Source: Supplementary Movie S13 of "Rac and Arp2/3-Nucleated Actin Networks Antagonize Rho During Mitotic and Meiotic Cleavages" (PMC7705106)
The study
The authors alter the activity of the small GTPase Rac and of the Arp2/3 complex, which nucleates branched actin, in sea urchin embryos (mitosis) and sea star oocytes (meiosis), and ask how each relates to Rho activity and cell division.

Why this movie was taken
It compares active Rho in Patiria miniata oocytes during meiosis I, in the period of surface contraction and polar body extrusion, without any added Rac. Left panel, labelled DMSO: solvent control (0.1%). Right panel, labelled CK666: 100 µM CK-666, an Arp2/3 inhibitor. Both oocytes were injected with RNA for rGBD-GFP (white), a rhotekin-based sensor that labels zones of active Rho, and for mCherry-EMTB (red), which marks microtubules, including the meiotic spindle. Each frame comes from a 20 µm medial slab taken at 0.5 µm intervals on a spinning disk confocal. Stated interval 30 s; the file has 18 frames, with no printed clock or scale bar, so the total time is uncertain.

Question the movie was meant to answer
Does inhibiting Arp2/3 change where, when or how strongly Rho is active in the oocyte during meiosis I?

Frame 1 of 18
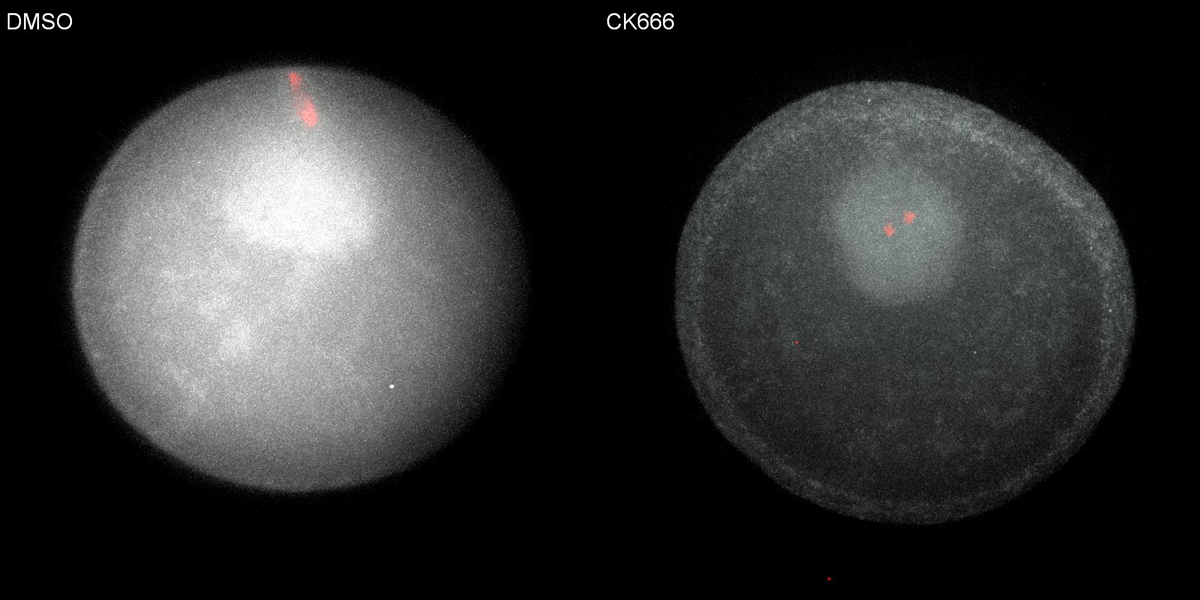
These sea star oocytes are in meiosis I, when an egg must discard half its homologous chromosomes in a tiny polar body. Normally the spindle docks end-on at the animal pole. As Cdk1 activity falls, a band of active Rho crosses the cortex toward that pole, driving a surface contraction through actomyosin. Rho then concentrates around the docked spindle pole, where a ring pinches off the polar body. CK-666 blocks Arp2/3-nucleated branched actin, testing whether that network shapes or restrains Rho activity.

The control oocyte appears poised for this: EMTB marks a short spindle standing perpendicular to the surface, its outer pole touching the cortex. In the CK-666 oocyte, two small EMTB foci, probably spindle poles, lie deep within a diffuse rGBD cloud. This oocyte may simply be at an earlier stage, or Arp2/3 loss may have hindered spindle positioning; one frame cannot tell. The cloud in each cell is probably sensor in former germinal vesicle material, rather than a Rho zone.

Neither cortex shows a focused Rho zone. The CK-666 oocyte has a broad, granular rim of rGBD, whereas the control is bright throughout its cytoplasm; differing sensor expression could explain much of that, so changes within each cell will be more informative.

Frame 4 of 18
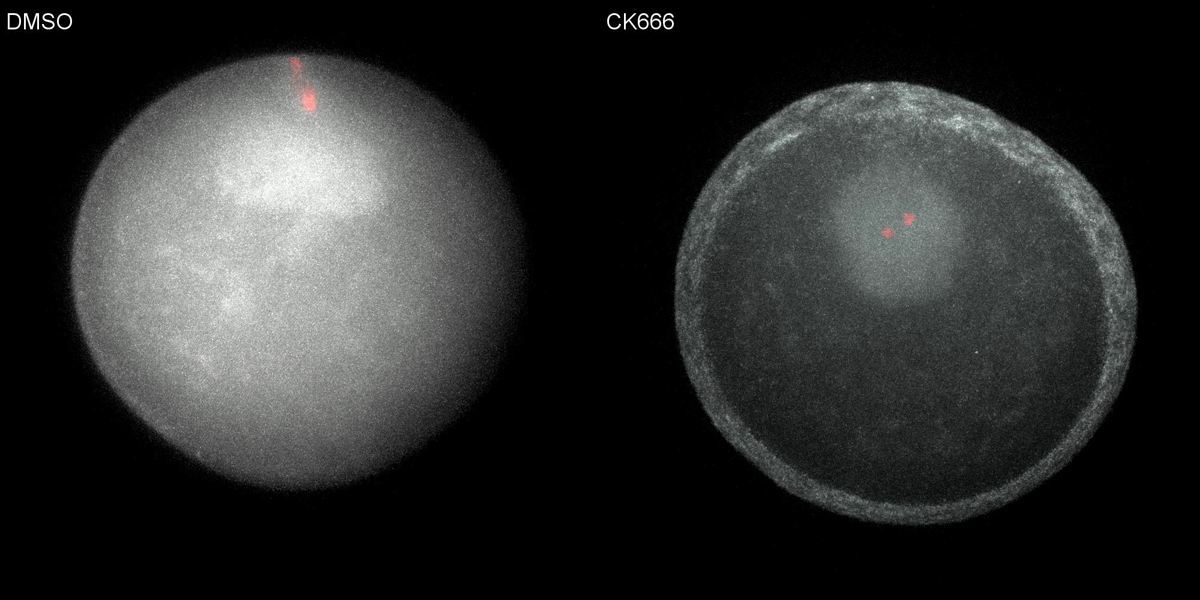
In the CK-666 oocyte, Rho is being switched on from the vegetal pole upward. The granular rGBD rim brightens all round, but its vegetal part has nearly doubled since the start, while the flanks and animal rim have gained only about a third. The animal rim, now streaked, still looks strongest because it began brighter. The cytoplasm just beneath dims slightly, as if sensor were being recruited to the membrane. In other sea star oocytes Rho turns on first where Cdk1 activity falls below a threshold, farthest from the former nucleus (PMC5636809); this vegetal start suggests that cue works despite Arp2/3 inhibition. The rim's width partly reflects sloping cortex within the slab. The two EMTB foci stay deep, so this activation does not require a docked spindle; it is probably timed by the cell cycle. That makes "simply an earlier stage" somewhat less likely.

The control oocyte begins to deform: it lengthens slightly along the animal-vegetal axis, and the germinal vesicle material flattens and moves toward the docked spindle. This fits the start of surface contraction pushing cytoplasm animalward. No clear cortical Rho band accompanies it, though the bright cytoplasmic sensor could mask a weak one.

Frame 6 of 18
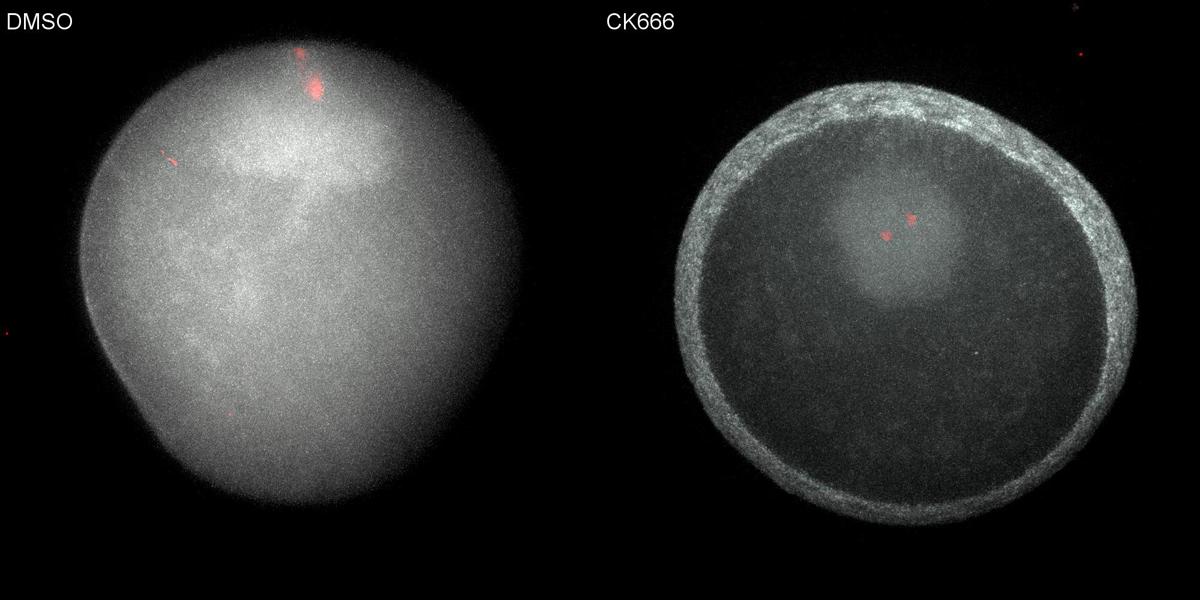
The control oocyte's surface contraction is now under way. Its vegetal flanks straighten and the cell becomes pear-shaped, with a narrower, extended vegetal end, while a thin rGBD line sharpens along one flank. That line is a plausible Rho band where the cortex is tightening; its brightest part shifts animalward, as expected for the wave known in sea star oocytes, but it is faint against the bright cytoplasm. The former germinal vesicle material moves further animalward and the spindle stays docked, keeping roughly its length, so there is no clear sign of anaphase yet.

In the CK-666 oocyte, the Rho front climbs toward the animal pole. The vegetal rim stops brightening and begins to dim, while the flanks and animal half keep rising, so the rim is for the moment nearly continuous above darker cytoplasm. The cell outline barely changes. Rho active over so much of the surface may pull on the cortex too evenly to deform it; alternatively, a cortex lacking branched actin may transmit force poorly. The deep EMTB foci move apart, to about a quarter farther than at the start. The undocked spindle may be lengthening toward anaphase, although tilting into the imaging plane would look the same.

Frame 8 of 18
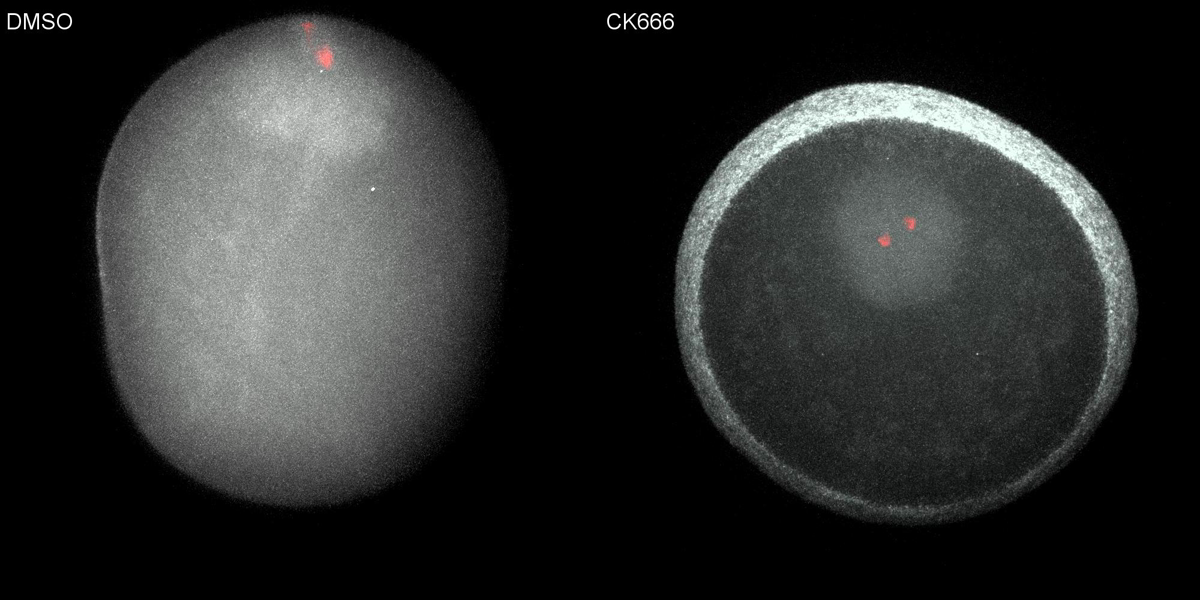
The control oocyte's contraction is travelling toward the animal pole. The tightened stretch of flank, with its thin rGBD line, now lies nearer the equator, while the vegetal end behind it has widened and rounded again, as if relaxing. Cytoplasm squeezed ahead of the band probably lengthens the cell and pushes the animal pole outward. The docked spindle moves with that cortex without lengthening, so anaphase is still not evident.

In the CK-666 oocyte, active Rho also travels as a vegetal-to-animal wave: the vegetal rim fades, the flanks are at or near their peak, and the animal half is still brightening strongly. The directional cue therefore survives Arp2/3 inhibition and needs no spindle at the cortex. The active zone is much wider than the control's, however, covering nearly half the circumference, although the control's bright cytoplasm could hide the edges of its band. Blocking Rho kinase in other sea star oocytes likewise turns the Rho band into a broad front, because inactivation at the rear depends on Rho kinase or its downstream effects (PMC5636809). Poor contraction here, for which the outline still gives no sign, might weaken the same feedback. The deep EMTB foci brighten clearly, so the spindle is changing alongside the cortex.

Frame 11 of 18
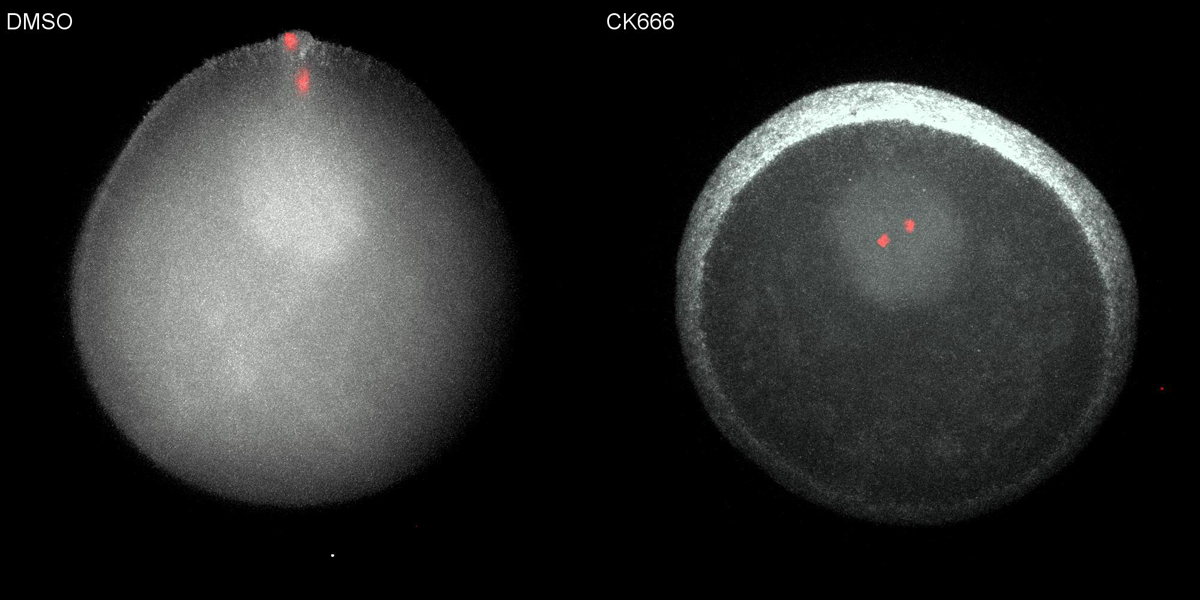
The control oocyte's contraction reaches the animal pole, and polar body formation appears to begin. The straightened flank and its thin rGBD line climb into the animal half, narrowing that end while the vegetal half widens. This squeeze probably drives the former germinal vesicle material back inward, away from the docked spindle. Animal cortex becomes crinkled and rGBD-positive, consistent with membrane bunching as active Rho arrives. By now a small rGBD-positive bulge surrounds the outer EMTB focus. The two foci are slightly farther apart, possibly early anaphase, although the outer one was out of view in between.

In the CK-666 oocyte, the Rho wave arrives at the animal cortex. The cap reaches its peak and has just begun to decline, the flanks fade behind it, and the vegetal rim is back to its starting level. Inactivation at the rear therefore proceeds without normal Arp2/3 activity, though the active zone is still about a third of the circumference wide. This oocyte neither contracts visibly nor bulges, so strong cortical Rho alone is not producing a polar body. The deep EMTB foci reach their brightest, about twice their level before the cap formed, and keep their wider spacing. Spindle poles there may be reorganizing at anaphase on roughly the same schedule as the cortex.

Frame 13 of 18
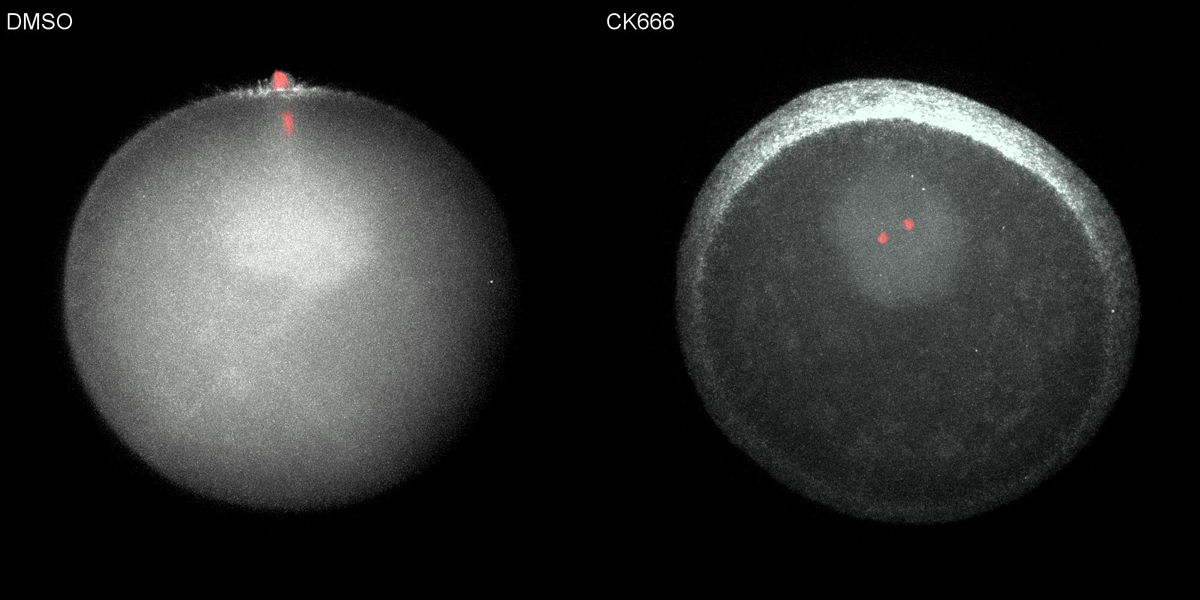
The control oocyte concentrates active Rho where its polar body is forming. As the contraction ends, the animal half relaxes from a peak to a rounded dome, and the former germinal vesicle material settles inward and spreads sideways. The crinkled, rGBD-positive cortex shrinks to a small patch, brightest in a line across the bulge's base, between the two EMTB foci. The outer focus now sits in the bulge. This fits a contractile ring, seen edge-on, closing around the spindle, with spiky membrane folds gathered beside it. The foci are no farther apart, so much of the bulge's emergence probably reflects cortex drawing in around the outer pole; full separation is not yet shown.

In the CK-666 oocyte, Rho activity now falls in the animal cortex, the last region the wave reached. The cap dims and its edges draw in toward the animal pole, but it remains more than a quarter of the circumference wide and forms no focus or ring. The EMTB foci remain deep and start to lose brightness. Rho's rise, travel and decline therefore still appear timed, but its final focusing is missing, perhaps because no spindle pole reaches the cortex, or because branched actin is needed directly.

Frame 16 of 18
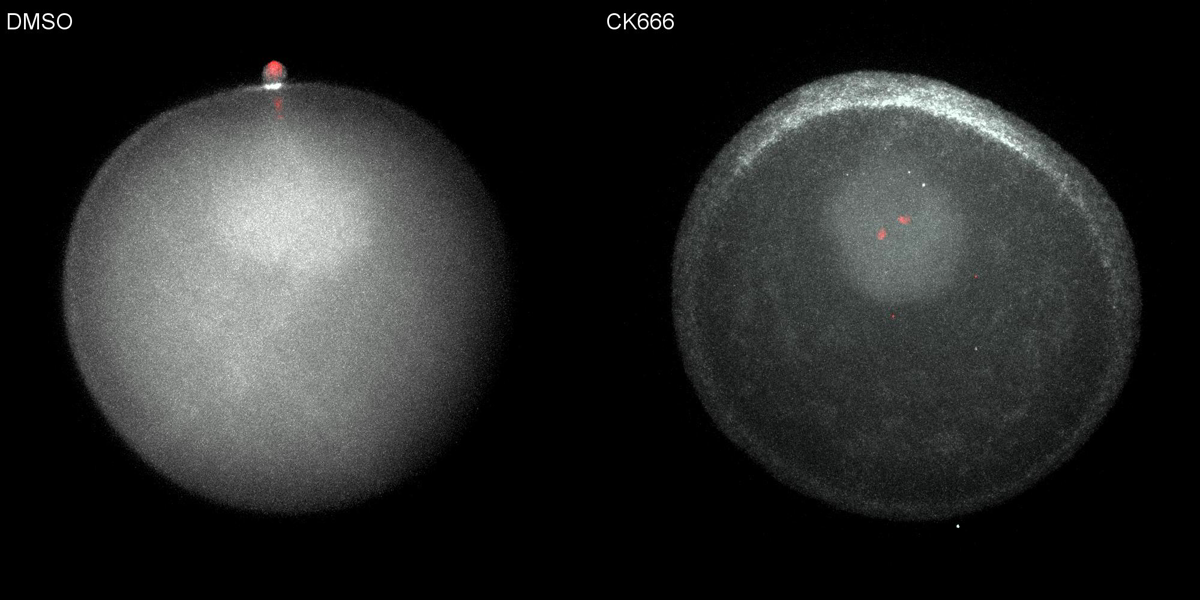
The control oocyte is pinching off its polar body. The bulge rounds into a small sphere holding the bright outer EMTB focus, while active Rho at its base shortens from a line to a compact, intense bar, less than half as long, as expected of a contractile ring closing to a narrow neck. The spiky folds vanish early, so Rho elsewhere on the cortex is shutting off while the ring persists. The inner EMTB focus fades and lies nearer the surface; the spindle's inner half is probably disassembling, though drift out of the slab could contribute. The two signals are now about a fifth closer together rather than farther apart, and final severing is not shown.

In the CK-666 oocyte, the animal Rho cap continues to dim and to shrink slowly from its edges, but it never gathers into a ring. The EMTB foci remain deep, lose about half their signal and lie slightly closer together, and one becomes lobed. The spindle is therefore probably disassembling here too, and both it and the Rho cap decline without cytokinesis. Whether the missing ring reflects spindle misplacement or a direct need for branched actin remains unresolved.

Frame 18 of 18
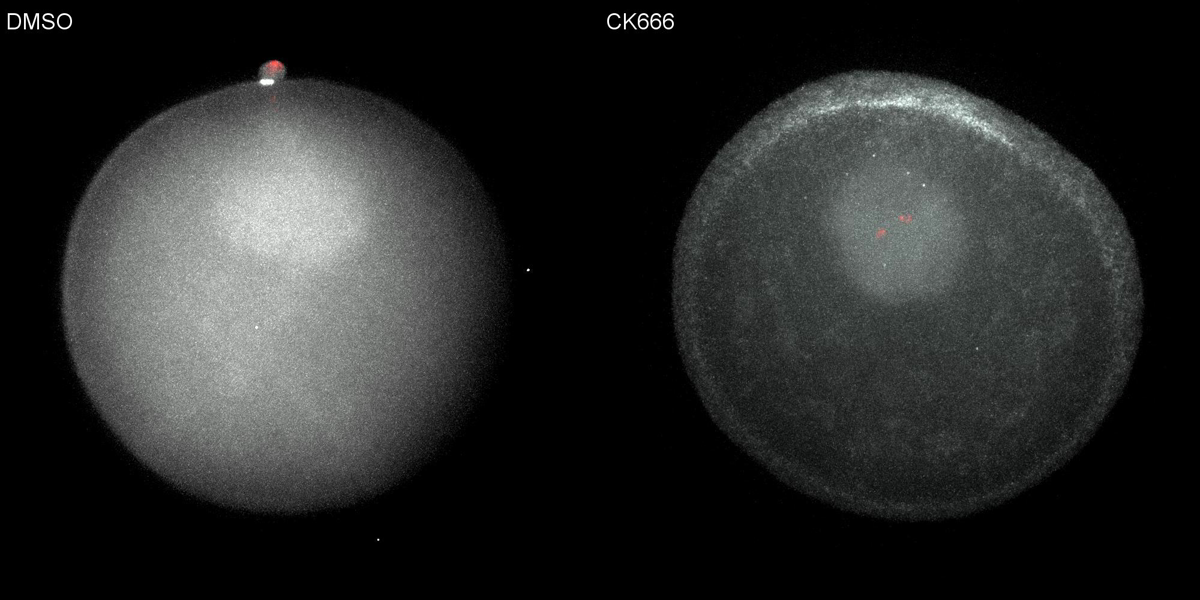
The control oocyte holds its polar body on a very narrow neck. Active Rho persists there as a slightly shorter, still intense bar, while the rest of the cortex stays quiet, as expected of a nearly closed contractile ring. EMTB dwindles to a trace at the inner focus and shrinks to an outer crescent in the polar body, so meiosis I spindle microtubules are probably disassembling. Severing is still not resolved.

In the CK-666 oocyte, Rho activity keeps falling. The cap dims further and never focuses. The deep EMTB foci fade in place; the lobed one now looks like two dots, perhaps paired centrioles separating as the cell exits meiosis I, or simply fragmentation of a faint signal.

In this pair, then, Arp2/3 inhibition leaves Rho's vegetal-to-animal wave intact, with its rise, travel and decline, but the active zone is broader and no ring follows. Because the spindle was never at the cortex, a direct effect on Rho cannot be separated from failed positioning, and differing sensor levels prevent comparing absolute strength.

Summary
A sea star oocyte must join a cell-wide, cell-cycle-timed wave of active Rho to a spindle docked at the animal pole. Times assume 30 s per frame and are uncertain. The control's spindle is docked from the start. By frame 6 (2.5 min), its vegetal flanks straighten beside a faint rGBD line. That band passes the equator near frame 8 (3.5 min) and reaches the animal region by frame 11 (5 min), when a bulge forms around the outer spindle pole. Active Rho focuses at the bulge's base by frame 13 (6 min) and narrows to a compact bar by frame 18 (8.5 min), consistent with a ring closing under a polar body. Severing is not shown.

The CK-666 oocyte also has a vegetal-to-animal Rho wave. Its cortical rGBD peaks at the vegetal pole in frame 5 (2 min), at the equator in frames 6–7, and at the animal pole in frame 9 (4 min). It then fades in the same order, and the animal cap shrinks and dims to frame 18. The outline barely changes, the EMTB foci stay deep, and no ring or polar body forms.

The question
Partly. Where: the wave's direction is preserved, but the active zone is broader, nearly half the circumference at frame 8 against a thin line on the control's flank, and no focused zone follows. Breadth alone is weak evidence that Arp2/3 restrains Rho. The control's bright cytoplasm could hide the edges of its band, and the study's wild-type-Rac oocyte also forms a broad animal cap before Rho focuses. When: both waves reach the animal cortex within about 1–2 min of each other in the movie, but the starting stages may not match, so a small timing effect cannot be excluded. How strongly: sensor levels differ too much to say. The missing ring could follow from the undocked spindle. In the study's CK-666 oocyte expressing active Rac, where a spindle lies sideways at the cortex, Rho does concentrate late near the spindle, without a polar body. That favours spindle position, but active Rac complicates the comparison. There is one oocyte per condition.

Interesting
1. The CK-666 oocyte's germinal vesicle cloud dims while cortical rGBD rises (frames 1–8), stays low while the cap is strong (to frame 11), then brightens as the cap fades (frame 18). Sensor is probably shuttling between limited pools; recovery argues against bleaching alone. Moderately sure. Quantify both pools alongside an inert fluorescent protein, at several sensor doses.

2. A Rho wave crosses the CK-666 oocyte with almost no shape change (under 1% in height to frame 11), whereas the control lengthens by about 14%. This need not be a general effect of the drug: the CK-666 oocyte with active Rac lengthens by nearly 10% during its wave. Tension spread over a broad zone, weak myosin recruitment or poor force transmission could explain this cell. Image myosin and F-actin in several oocytes, and measure tension by laser cutting or aspiration.

3. The deep EMTB foci in the CK-666 oocyte move apart by about a third (frames 1–7), roughly double in signal (frames 6–11), then fade, one becoming two dots by frame 18. The undocked spindle may run through anaphase on schedule with the cortical wave. Low to moderate confidence, because tilt could alter the spacing. The two dots might be separating centrioles, as starfish normally discard three of four into the polar bodies (PMC6071224), or fragmentation. Image chromosomes and centrioles, adding CK-666 before or after docking; late addition would also test whether ring loss requires a misplaced spindle.

